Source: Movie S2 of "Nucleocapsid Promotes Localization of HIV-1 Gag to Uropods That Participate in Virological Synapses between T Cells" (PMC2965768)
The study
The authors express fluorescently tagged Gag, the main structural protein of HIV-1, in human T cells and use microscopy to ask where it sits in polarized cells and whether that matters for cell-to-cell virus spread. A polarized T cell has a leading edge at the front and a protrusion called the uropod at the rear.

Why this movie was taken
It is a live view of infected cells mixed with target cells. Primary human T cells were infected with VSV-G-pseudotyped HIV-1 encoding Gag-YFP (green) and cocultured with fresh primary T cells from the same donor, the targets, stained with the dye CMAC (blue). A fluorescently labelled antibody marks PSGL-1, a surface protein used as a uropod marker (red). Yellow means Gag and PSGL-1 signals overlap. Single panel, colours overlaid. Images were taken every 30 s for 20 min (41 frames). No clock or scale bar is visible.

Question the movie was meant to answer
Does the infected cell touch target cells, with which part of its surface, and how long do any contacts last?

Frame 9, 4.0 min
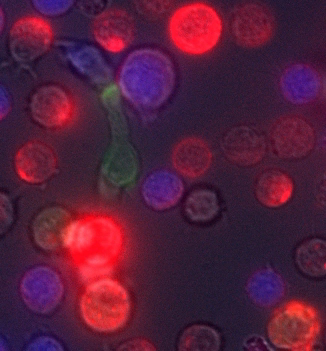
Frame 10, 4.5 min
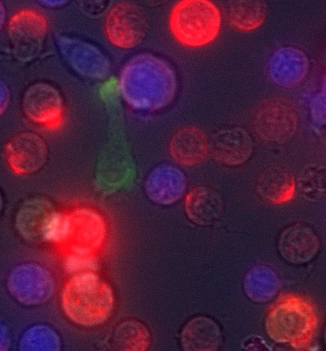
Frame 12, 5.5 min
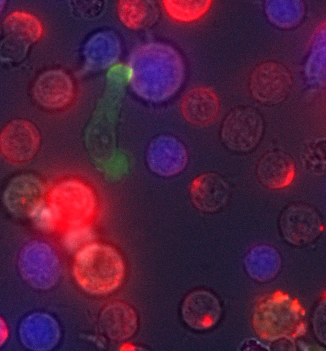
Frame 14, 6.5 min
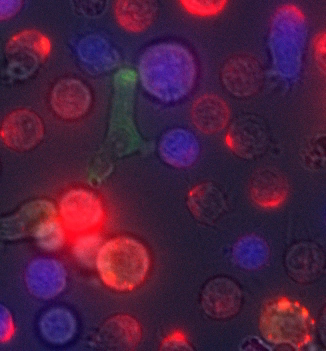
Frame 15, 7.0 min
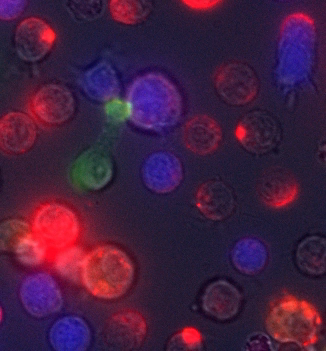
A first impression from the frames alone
Rear-to-rear trio: both targets mostly send protrusions away from the infected uropod. Seen: the large target ruffles away from the knob at 4.0 and 8.5-10.5 min. The smaller target extends thin processes or tapers away from the knob at 5.5, 7.0, 9.0-9.5, 11.0-12.0, 16.5-17.5 and 20.0 min, with its blunt end on the knob. The infected cell's own front also points away, so three cells seem to pull outward from one junction that holds. Inference: the targets may be engaged through their rears or immobile sides, and the junction may bear load from three motors. Established: contact-induced synapses are often pictured with the target polarizing toward the contact. An outward arrangement would differ, although exploring protrusions may simply be easier to see on a free edge.

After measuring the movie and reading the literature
Small target faces away; large ruffles sideways
Of two uninfected T cells stuck to the rear knob of one HIV-infected T cell, the smaller mostly put out processes on its far side while the larger ruffled from its flanks, so a three-way outward pull is not shown.

Not tested, and needed for any cause: blinded scoring, touching uninfected pairs, the moments before contact, and actin, MTOC or CD4 in the targets. What follows is one trio in one movie.

An HIV-infected T cell holds two uninfected T cells on the knob at its rear for the 20-minute film. The first reader saw both targets pushing protrusions away from that knob and suggested three cells pulling outward through a rear-to-rear junction. The first part holds for one of the two targets.

In the smaller target, 18 of 25 readable frames have a process or taper at 135 degrees or more from the knob. The mean is 141, against 111 for random places on its unobstructed rim (p=0.001 in 2-minute episodes). Two measurements are weaker: an automatic detector gives 137 against 125, and raw texture is flat with angle. Free-edge bias may therefore explain much of it. Its end at the knob is often stretched into a neck, not blunt.

In the larger target, 18 of 19 ruffling frames lie at 60-120 degrees, on one flank early and on the other from 8 minutes. It ruffles sideways and is otherwise mostly round. In five frames (9-11 minutes) PSGL-1, a rear marker, is brighter on its rim beside the knob, in pixels with little green signal, while the ruffle is up to 115 degrees away. That supports contact near its rear for about two minutes only.

Outward pulling is not supported. The field drifts and the trio partly drifts with it. After subtracting nearby cells, neither target moves outward along its own axis; net motion follows the infected cell's front, mainly late, and is noisy. Balanced tension is not excluded.

The simplest account, inferred, is that attached targets keep ordinary intermittent polarity. Three of three free stained polarized cells followed by eye show PSGL-1 opposite their processes. The other three movies contain no stained targets.

The paper says, as data not shown, that infected uropods contacted both ends of polarized targets about equally, so one target facing away is expected, and a general rear preference is not. Figure 3A shows this trio without target polarity. Later work saw mitochondria polarize in the infected cell but not in the target, and a review lists MTOC reorientation for the infected cell, so targets need not face the contact. Only the minute-by-minute angles in two targets are left as new. Interest is low.

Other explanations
(1) Free-edge bias only, about 25%. The by-eye null disfavours it for the small target (141 vs 111) but the automatic one only narrowly (137 vs 125), and raw texture is flat. For the large target it predicts about a third of ruffles at >=135; 1 of 19 is.
(2) Contact actively repolarizes targets away from it, about 5%. Not testable: no before-contact phase.
(3) Three motors loading the junction, about 10%. Bystanders drift about 87 px up by frame 12 and the large target 111 px up. Relative to local bystanders, 0 of 2 targets moves outward along its knob axis (large -1.4 +/- 1.3 px/frame, small -1.7 +/- 1.6). Net motion is along the infected cell's front (large +1.9 +/- 1.6, small +3.5 +/- 1.8; only the small is near 2 SEM), mostly at 14-20 min (large 57 px, small 74 px). This fits co-drift plus possible towing. Balanced tension is not excluded; the small target's neck is compatible with it. Bystander matching is noisy.
(4) Display artefact: red mean falls from 85 to 34 and focus varies, but no frame is repeated and processes are visible in brightfield; it does not explain the angles.

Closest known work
Nearest: PMC2965768 (source, opened): infected uropods meet both ends of polarized targets about equally. Left as new: only the minute-by-minute angles in two individual targets.
PMC4301097 (opened): mitochondria polarize to the contact in the infected cell, 'not in the uninfected target T cell'; fixed cells, organelles not protrusions.
PMC3164651 (opened): MTOC polarization in infected cells; passages read give no target front.
PMC3185707 (review, opened): MTOC polarization 'within the infected T cell', actin remodelling in both cells, contacts about 60 min on average.
PMC3185721 (review, opened): polysynapses with up to five targets; nanotubes as possible 'stretched synapses' while cells migrate; no target rear orientation in passages read.
PMC4690882 (opened): no match for uropod, leading edge, rear or trailing.

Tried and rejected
Raw texture by angle: flat for the small target away from the knob and contaminated near it, so it does not support the by-eye result. PSGL-1 peak angle at the rim: rejected, because the knob's own red and YFP sit at 0 deg; only low-green pixels of a check are used. Whole-field drift diverges from the trio after 15 min; local bystanders used instead. No uninfected touching pair was measured. Nine literature searches were run.

